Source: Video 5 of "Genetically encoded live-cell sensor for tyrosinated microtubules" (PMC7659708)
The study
The authors developed a small binder protein, A1aY1, from a yeast display library against the C-terminal tail of alpha-tubulin ending in tyrosine, and tested it as a fluorescent sensor for tyrosinated microtubules in living cells.

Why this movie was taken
It is one of a set comparing untreated cells with cells given different microtubule-targeting drugs. Human U2OS cells stably express the red sensor (TagRFP-T fused to A1aY1, shown in grayscale), which labels tyrosinated microtubules. They were treated with 0.5 mM colchicine on the microscope stage at 37°C with 5% CO2 and imaged in a single plane by TIRF microscopy. Left: the wider field, with a yellow box; right: apparently the boxed region enlarged. The printed clock (minutes:seconds) runs from 00:00 to 24:57, about 6 s per distinct frame in this file; the methods give acquisition intervals of 1-3 s. Scale bar 5 µm (left panel). The exact moment of drug addition relative to 00:00 is not stated.

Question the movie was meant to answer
What happens to individual microtubules over time in living cells exposed to colchicine, and where along their length do any changes occur?

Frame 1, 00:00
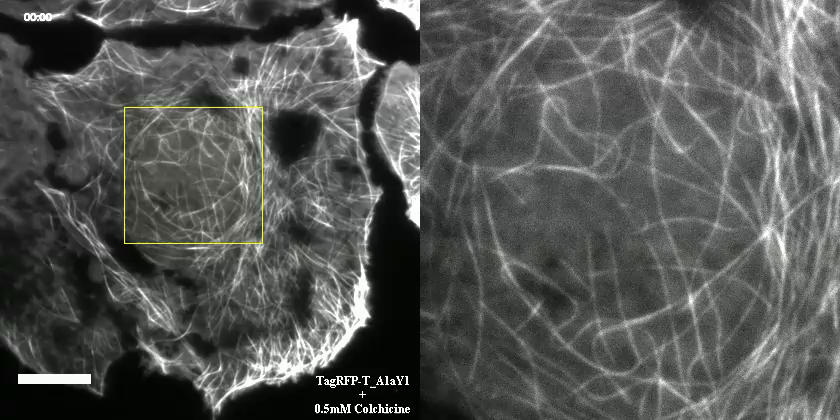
The microtubules of this U2OS cell are still a dense, largely intact network at 00:00. Each is a hollow polymer of αβ-tubulin dimers. In untreated cells, plus ends alternate between growth and shrinkage, while the lattice behind them exchanges little tubulin. New polymer carries α-tubulin ending in tyrosine, which enzymes remove from long-lived microtubules, so the A1aY1 sensor reports mostly the younger, dynamic population; fully detyrosinated stretches would be dim or invisible. The haze between filaments is probably unbound sensor, perhaps with some bound to soluble tubulin.

TIRF restricts the view to microtubules near the basal membrane. They crowd toward the lower cell margin and bundle beside the boxed region. Inside the box, which probably lies beneath the nucleus, they are sparse enough to follow singly: long, continuous, often gently bent or looped, crossing one another without obvious gaps.

Colchicine binds tubulin dimers at the α–β interface and holds them in a curved shape that fits poorly into a straight lattice. It should therefore block growth and favour net disassembly, but the binding is slow. The intact network suggests the drug has had little effect yet, though its time of addition is unknown. The test is whether microtubules are lost from their ends or also break along their length.

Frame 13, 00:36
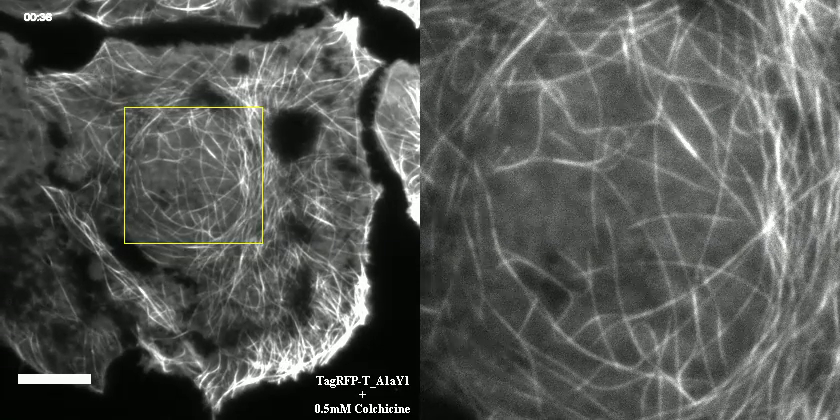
The network keeps remodelling as a dynamic array, with no sign yet of wholesale depolymerization. In the boxed region most long microtubules remain traceable from 00:00 to 00:36, while bends and loops change shape: an arched filament becomes more angular, and a hooked one straightens within about 6 s. Motors, cytoplasmic forces and end growth or shrinkage could all contribute.

The straightened segment comes to lie along a fainter filament that, at 00:00, already ran from near its tip toward the focus where several microtubules converge, and it then grows steadily brighter. Two overlapping microtubules would explain this, the hooked one having been pushed or drawn onto its neighbour. The bright tip advances only a few tenths of a micrometre, so no net growth needs to be invoked. Nearby, a gently curved filament that seemed to reach the same focus now fades short of it. End shortening would fit, but its path crosses others, so the missing part may belong to one of them or have left the TIRF field.

These seconds therefore do not reveal whether free tubulin can still polymerize. I see no convincing break along a microtubule.

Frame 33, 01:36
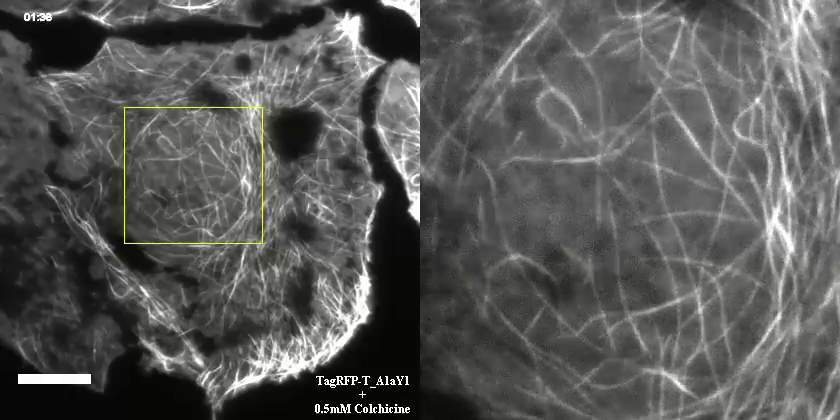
The microtubules are being pushed along their length and buckling, while the network stays largely continuous. One angular filament is drawn into a narrow loop by 01:36, less than about 1 µm across, and another bulges into a sharp elbow beside the bundle. Such bends form in seconds and probably reflect compression by motors, or growth against a held point. In other cells, strong curvature can precede breakage, so these are sites to watch, but neither filament is clearly severed.

The bright straight segment dims as a more even line extends toward the focus. This supports two overlapping microtubules, now probably sliding apart. The gently curved filament whose far part had faded spans most or all of the way again by about 00:57, so lasting end shortening there is unsupported.

The central cytoplasm and left side of the box look sparser, possibly early net loss. With the dense margin persisting, filaments leaving the TIRF field could also explain this.

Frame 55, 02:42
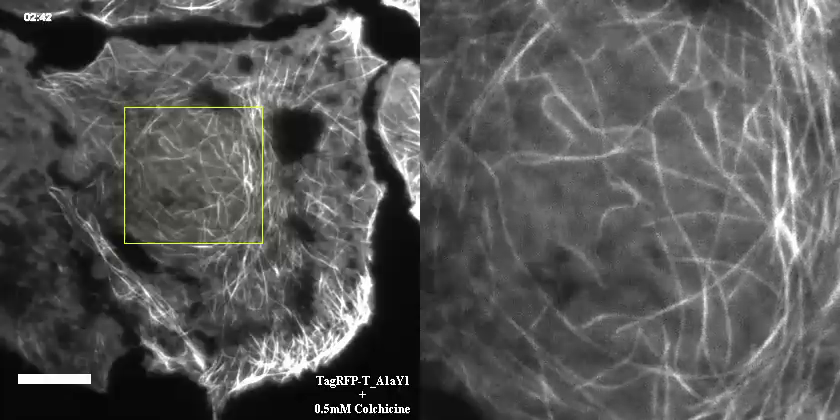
A candidate for breakage along a microtubule appears at a sharp bend, but it does not hold up well. Above the diagonal filaments left of the bundle, an apparently continuous filament forms a corner by 01:46 and an arch by 01:57. From about 02:15 its tightest turn fades into a gap while both arms stay visible. By 02:42, however, one arm has swung straighter and a faint, forked signal again bridges from its tip toward the other arm. Severed ends should not rejoin where colchicine blocks regrowth, so the apex probably buckled out of the TIRF field, or two microtubule ends parted and met; a break is possible but not shown.

Strong curvature need not break a filament: the elbow beside the bundle curls almost into a ring around 01:57–02:09, then relaxes without clear severing, and the narrow loop stays a hairpin. In mid-box, a straight microtubule crumples into a hooked S between 02:21 and 02:42, probably through motor-driven compression. An arched filament at lower left fades, which, with a sparser centre, suits gradual net loss, while the dense cell margin persists.

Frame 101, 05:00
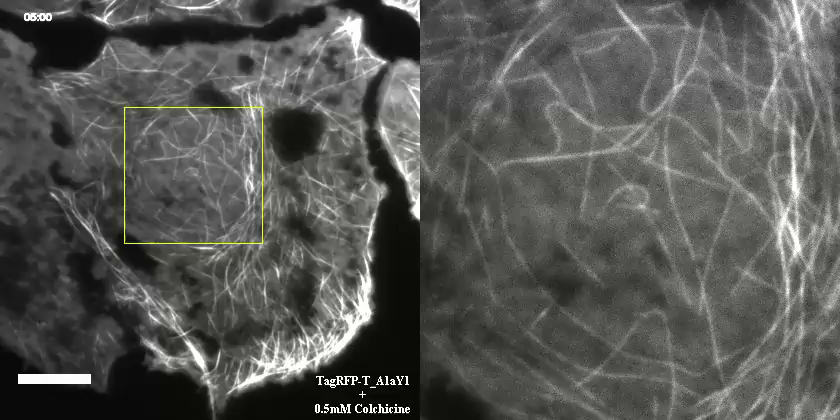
Net loss is becoming easier to see in the boxed region, while the surviving microtubules keep buckling. Below its centre, a long diagonal filament largely disappears by about 03:33, leaving a piece about 1.7 µm long that shrinks to 0.6 µm by 04:09. A curved one nearby dwindles to roughly 1 µm by 04:15 and is gone by 04:36. Such leftovers suit depolymerization without rescue, as expected when colchicine-bound tubulin cannot support regrowth. Partial exit from the TIRF field could look similar. The bend that faded at 02:15 is continuous again by about 02:51, which argues against severing there.

The crumpled S closes into a loop by 03:27 and stays below about 1 µm wide through 05:00, so a microtubule can hold extreme curvature for over a minute. By 05:00 the tight turn joining it to a neighbouring vertical segment seems missing, a possible break, though that frame is noisy. The older hairpin folds into a smaller kink, and higher in the box another microtubule hooks down onto a filament crossing by 03:51, so motors probably still drive sliding and compression. The bundle and cell margin remain densely labelled, so the loss is uneven.

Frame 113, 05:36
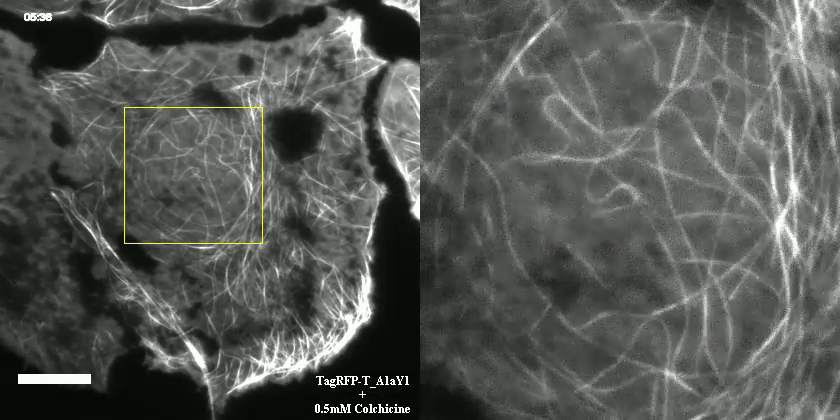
Colchicine-exposed microtubules are still both shortening and bending, and one now shows loss from an end. Left of the bundle, the diagonal filament that reached a near-vertical neighbour retreats from its lower end from about 05:12, shrinking from roughly 2 to 1 µm by 05:30 while the rest stays in place. At about 4 µm/min, this probably reflects subunits leaving a tip that cannot regrow, though gradual exit from the TIRF field could mimic it. Above it, a bend tightens into a hook by 05:30 without a visible gap, again suggesting compression.

The tight turn beside the mid-box loop is visible again from about 05:12, so the possible break I raised at 05:00 is unsupported.

Many filaments in the enlarged view differ abruptly at 05:36, including several micrometre-long ones crossing the lower right of the box. They reproduce the network of about 03:09, while the wider view shows no such rearrangement. That enlarged view is out of sequence, so its apparent gains are not new polymer.

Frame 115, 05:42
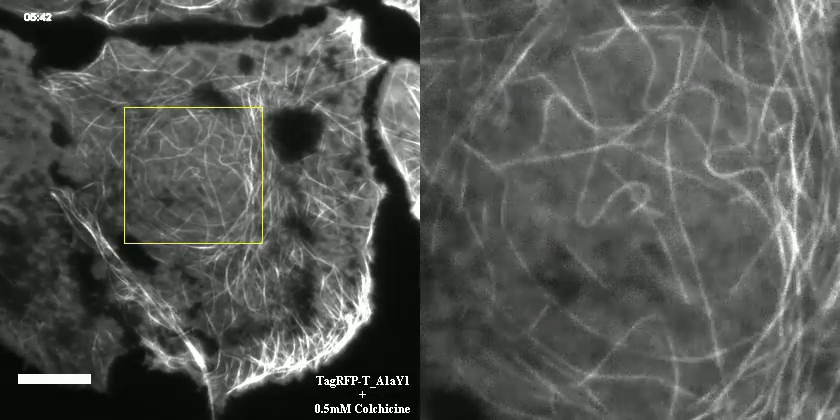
The microtubules changed little over these six seconds. The enlarged view is back in sequence at 05:39, and from then to 05:42 the boxed network is almost static, so neither new end loss nor a new break is convincing. The diagonal filament that was shrinking left of the bundle is down to a stub of about 0.5 µm, roughly a quarter of its length at 05:12, and the stub holds steady for these seconds.

Beside the bundle, a microtubule keeps a sharp S-shaped bend, with its tightest turn well under 1 µm in radius and no visible gap. Compression by motors probably holds this shape, and its lattice tolerates the strain for now, again arguing that curvature alone does not sever a microtubule.

The strong bends already present just before 05:36 are still there, as expected if only the enlarged 05:36 view was misplaced. The evidence still favours slow, uneven loss, with the bundle and cell margin densely labelled.

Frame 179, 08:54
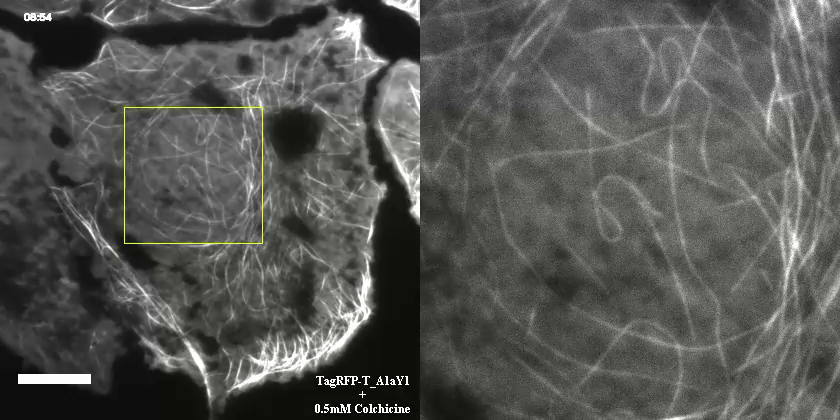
Strong bending now gives a good candidate for breakage along a microtubule, at the tightest turn. Beside the bundle, the S-shaped filament contorts at 06:15, sharpens to a corner at 06:45 and holds a tight S through 07:51. The turn thins from about 08:30 and opens by 08:51; at 08:54 the upper arm is a straighter segment about 1.5 µm long whose lower end stands apart from the arm still running into the bundle. Relaxed arms flanking a gap suit release of bending strain by severing. Loss of dimers at the strained lattice, which colchicine may prevent from being repaired, could explain the delay; exit from the TIRF field remains possible. Because 08:54 is noisy, the gap needs to persist.

Compression continues elsewhere: a filament near the top of the box folds into a U, and the mid-box microtubule opens its small loop, then curls into a hook without an evident break. The arch above the long horizontal filament also disappears after 08:21, through straightening or loss. The dense margin persists, so depolymerization remains slow and uneven.

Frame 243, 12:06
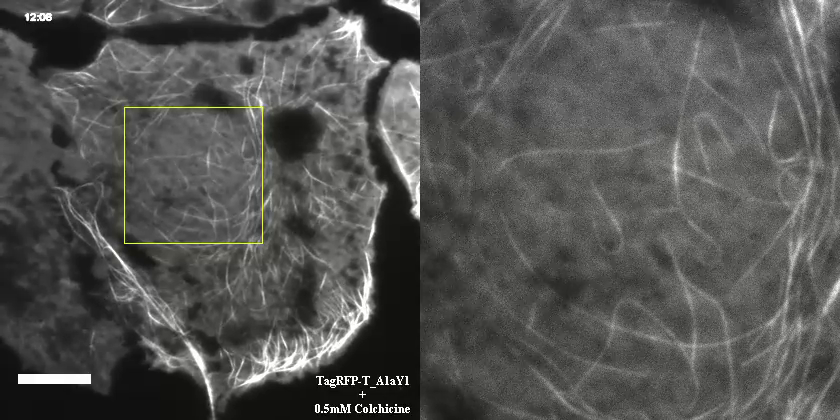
Microtubule loss is now outpacing any replacement in the boxed region, and several strained filaments come apart at their bends. The mid-box hook loses the crown of its arch between 09:27 and 09:57, leaving a narrow hairpin and a short separate piece; by 12:06 the hairpin has dwindled to one hooked strand. The sharp left-hand corner of the long horizontal filament also opens, and its gap persists. The gap beside the bundle at 08:54 persists past 10:00, and the arm on its bundle side disappears by 10:15, which strengthens the case for severing. The other arm buckles into an S, then loses its outer turn after 11:33 and remains as a detached-looking arch by 12:06. Breakage followed by loss from the new ends would explain this sequence, since colchicine-bound tubulin should prevent regrowth, though exit from the TIRF field could contribute.

Two filaments instead shorten from one end: a short segment crossing the bundle-side arm loses about 0.9 µm between 09:27 and 09:57, and an upper-left diagonal about 1 µm between 09:57 and 11:03, so end loss also operates. I discount the enlarged 10:30 view, where earlier shapes briefly return. The dense cell margin still resists.

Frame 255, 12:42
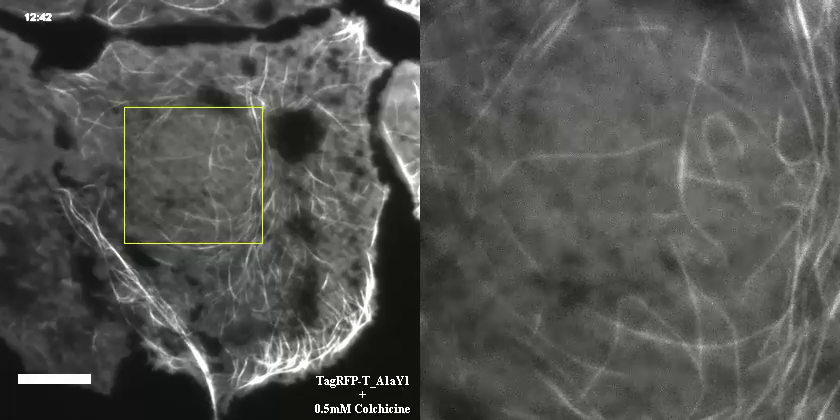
The last piece of the mid-box hairpin now depolymerizes completely, and mainly from one end. Its straight upper arm goes first: the roughly 2 µm strand is about 1 µm by 12:18, while the hook at its other end stays in place; only a faint cup of that hook remains at 12:30, and it is gone by about 12:36. A loss of about 5 µm/min without rescue resembles the earlier end loss. This supports the sequence proposed at 12:06, in which fragments of a bent microtubule shrink away because colchicine-bound tubulin cannot rebuild them.

The side filament running from the bright vertical microtubule to the bundle may also have broken. It spans the whole way at 12:30, but by 12:42 it ends in a downward kink, separated from a short stub at the bundle by about 0.5 µm. Compression followed by severing would explain this, but the kinked part could have left the TIRF field, so the gap must persist. Other filaments in the box dim just as the whole field slips sideways by about 0.2 µm, so a slight focus change may exaggerate the loss here. Neighbouring hooks stay strongly bent, and the dense margin shows no comparable loss.

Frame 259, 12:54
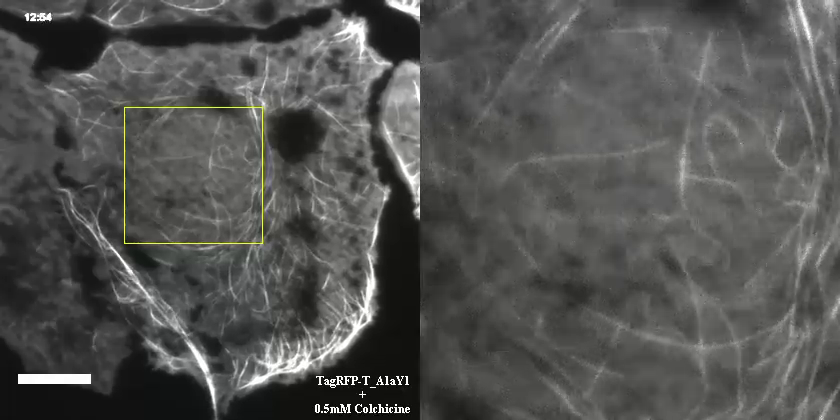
The suspected break in the side filament near the bundle now looks more credible, because its gap persists to 12:54. The arm anchored at the bright vertical microtubule still ends short in a fading downward kink, while the stub at the bundle, arched at 12:45, lies straighter by 12:51. Relaxation of a freed end after severing would explain this, although the missing stretch may have left the TIRF field. Twelve seconds have not visibly shortened either piece much, so rapid shrinkage need not follow a break at once.

The hook above sharpens from a smooth U to a corner without an evident gap, consistent with continued compression. The arch low in the box loses its crown, and the tail of the vertical microtubule thins, but I would not call these breaks yet: both follow the enlarged 12:48 view, whose extra filaments come and go within seconds and are probably out of sequence. The dense margin still resists.

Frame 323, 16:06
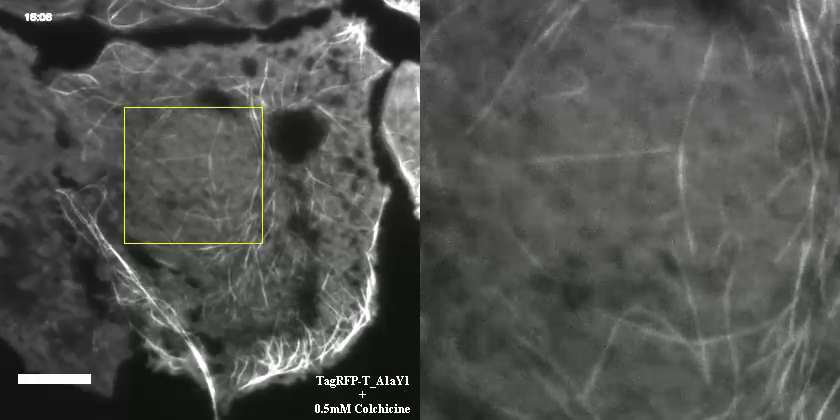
Microtubule fragments left after earlier bending or breakage are now being cleared from the boxed region, apparently without regrowth. The side arm on the bright vertical microtubule, about 1.2 µm long at 12:54, is gone by 13:27. This fits depolymerization after a break, though at more than 2 µm/min if it shrank by end loss.

The neighbouring hook keeps its smooth crown until 14:30, loses one arm by 15:03 and disappears by 16:06. That order suggests shortening from an end rather than severing at the bend, although exit from the TIRF field could contribute. The sharp hook at the bundle also fades.

The tail of the vertical microtubule buckles instead. It folds sharply at 14:09, and by 14:33 faint turns link it to the next filament through a small arch. One long microtubule compressed into a serpentine, with parts near the limit of the TIRF field, would fit, though two overlapping filaments could look similar. Low in the box, a small arch visible at 13:57 spreads into a broad one, and by 16:06 its far arm meets a vertical filament in a sharp V without a convincing gap. The dense cell margin persists, so clearance remains local.

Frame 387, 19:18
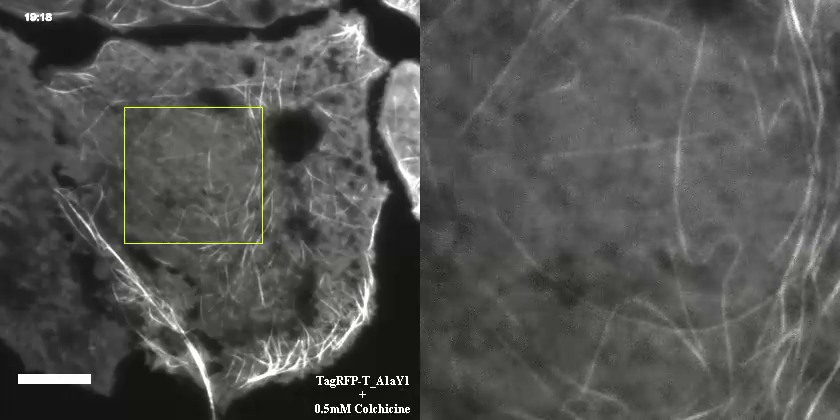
Surviving microtubules are still being pushed and buckled more than they are being cleared. The tail of the bright vertical microtubule stays joined to its neighbour through a serpentine bend: an arch is clear by 17:42, and by 18:45 a smooth U-turn joins it to the tail. Each turn is well under 1 µm across, yet no gap persists through 19:18. Motor-driven compression of one long microtubule would fit, though two overlapping ones could mimic it.

The horizontal filament shifts about 0.4 µm toward the vertical one at its trailing end, while its other end, which had stopped at the vertical microtubule, appears about 1.5 µm beyond it between 17:15 and 17:36. Sliding explains only part of this. The rest is probably a tip that came into the TIRF field, or a second filament; net growth would fit the numbers but is unlikely in colchicine. Near the top of the bundle, a filament with a hook forms after 18:45, possibly two filaments meeting.

Loss continues locally: the loop beside the bundle opens into a straight piece by 17:42 that is gone by 18:15, consistent with depolymerization or exit from TIRF. The dense margin persists.

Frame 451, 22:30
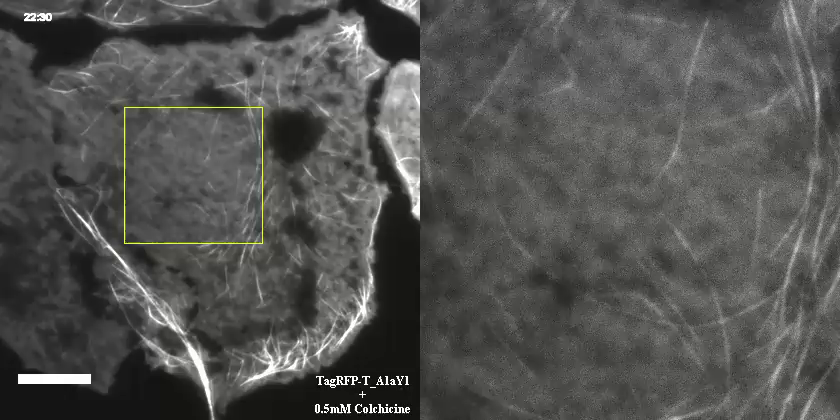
The buckled microtubule beside the bundle comes apart in the TIRF view, but parts of it return, so severing is not secure. The serpentine filament is still continuous at 20:03; by 20:09 about 3 µm of it, including both turns, has faded. That is several times faster than the end losses of 4–5 µm/min seen earlier, so much of this stretch probably left the TIRF field. I ignore the enlarged 20:18 view, which repeats an earlier shape. From about 20:30 a middle piece is again continuous with the lower arm in a gentle curve; a second gap then isolates a piece about 1 µm long. The upper arm ends in a short hook that swings sideways and shortens by 22:30. A true break below that hook remains possible.

Sliding is clearer. Near the bundle top, the straight arm of the hooked filament moves lengthwise by about 1.7 µm between 19:33 and 20:00, past the point where the hook meets it, and parts from it by 20:15. These are probably two microtubules gliding past each other rather than one severed at a corner. The straight fragment keeps roughly the same length while moving another 0.6 µm after 21:57, and the horizontal filament's trailing end advances nearly 2 µm toward the bundle, so motors or cytoplasmic flow probably carry both.

Low in the box, the arch loses its crown by 20:54 and one arm by 21:27. The dense margin persists.

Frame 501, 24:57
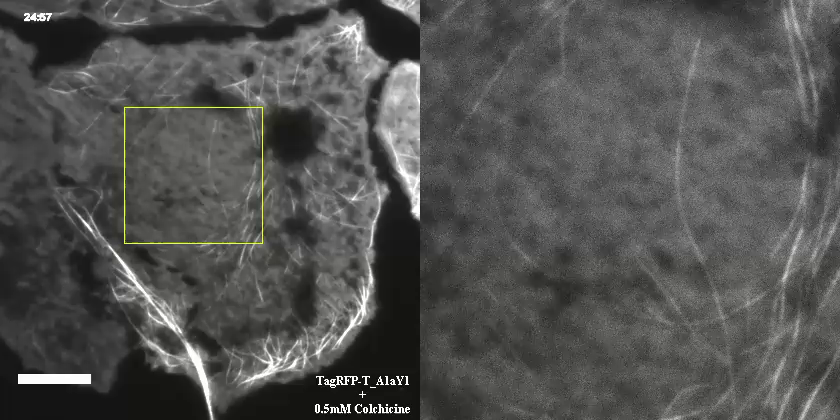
The serpentine microtubule beside the bundle becomes continuous again, so it was probably never severed. Between 24:36 and 24:45 its short hook swings into line and a smooth, gentle curve fills the gap of about 1 µm; the join then holds in the enlarged view to the end and is also visible in the wider view at 24:57. Regrowth of 1 µm in about 9 s is unlikely in colchicine; more probably the missing stretch had buckled out of the TIRF field and settled back as compression eased. Ends of separate microtubules coming into line would look similar.

Loss continues beside it. The horizontal filament shortens at its free end by 24:09 and is gone by 24:36, fitting depolymerization without rescue. The straight piece detached near the bundle instead slides about 2 µm along its own axis by 22:54 with little change in length, then shortens from about 1.9 to 1 µm by the end, so transport comes first and loss after it.

The bundle's new interruption coincides with dimmer surrounding haze, so local loss of the TIRF view is likelier than breakage. The lower margin is still the densest array after 25 minutes, although it too has thinned since 00:00.

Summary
Microtubules grow and shrink mainly at their ends, while motors and other cytoplasmic forces bend them. Colchicine-bound tubulin fits poorly into the lattice, so lost polymer should not be replaced. At 00:00 the A1aY1 sensor showed a dense tyrosinated network. During the first three minutes filaments slid, overlapped and buckled, some into hairpins; a gap that opened at a bend at 02:15 closed again by 02:51. Detected filaments covered about 14% of the box at the start, 8% by 05:00, 4% by 10:00 and 1–2% from 13:30 on, while the haze between them hardly changed, so bleaching does not explain the loss. Part of the drop around 12:00–13:30 coincided with a small slip of the whole field and may be exaggerated by focus. From 08:51 strained filaments came apart and remnants shrank, one vanishing by 12:36. Buckling and sliding continued to the end, when one long curved microtubule and a few short pieces remained beside the thinned bundle. The lower margin thinned less, from about 29% to 18%. Loss was therefore slow, uneven and without convincing regrowth.

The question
Individual microtubules buckle, shorten or apparently break, and mostly disappear. Loss from ends is supported at 05:12–05:33, 09:27–11:03 and 12:06–12:36, at about 1–5 µm/min. Apparent breaks lie along the length, usually at tight bends: best at 08:51–10:15, 09:27–09:57 and 12:42–12:54. Two other gaps, at 02:15 and 20:09, closed again, and many sharp bends survived, so neither curvature nor a gap in a single TIRF plane proves severing. In the untreated companion cell, filament cover in its box stays within about 15% for 10 minutes although loops and bends form there too. One cell of each kind suggests that the net loss belongs to the drug and the bending does not. Ends and polarity are unmarked and the time of drug addition is unknown, so single events cannot be assigned to colchicine.

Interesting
First, sliding and buckling continued when net growth seemed absent: a fragment moved about 1.7 µm along its axis at 19:33–20:00 and about 2 µm at 22:30–22:54 without clear shortening. Motors or flow, rather than polymerization, probably supply the force. I am moderately confident. Inhibiting kinesin-1, dynein or myosin II separately, with end markers, would test this.

Second, some sharp bends lasted over a minute while others separated. In vitro, kinesin-driven buckling breaks microtubules at high curvature, and without free tubulin all buckled ones vanish within 10 minutes; in PtK2 cells such breaks are rare (PMC13159159). Free tubulin also protects microtubules from motor damage in vitro (PMC7611741). Colchicine might therefore turn survivable damage into breaks by blocking repair. Confidence is low. Fast three-dimensional imaging, depletion of katanin or spastin, and laser cuts as a reference would help.

Third, tyrosinated microtubules outlasted others at the lower margin and in a cable beside the left-hand neighbouring region, which grew brighter and more compact by 16:06. Bundling proteins or anchorage may protect them, and local contraction may gather them. I am confident of uneven survival, but not of its cause. Staining for acetylation and crosslinkers after fixation, and drug washout, would test protection; inhibiting myosin II would test gathering.

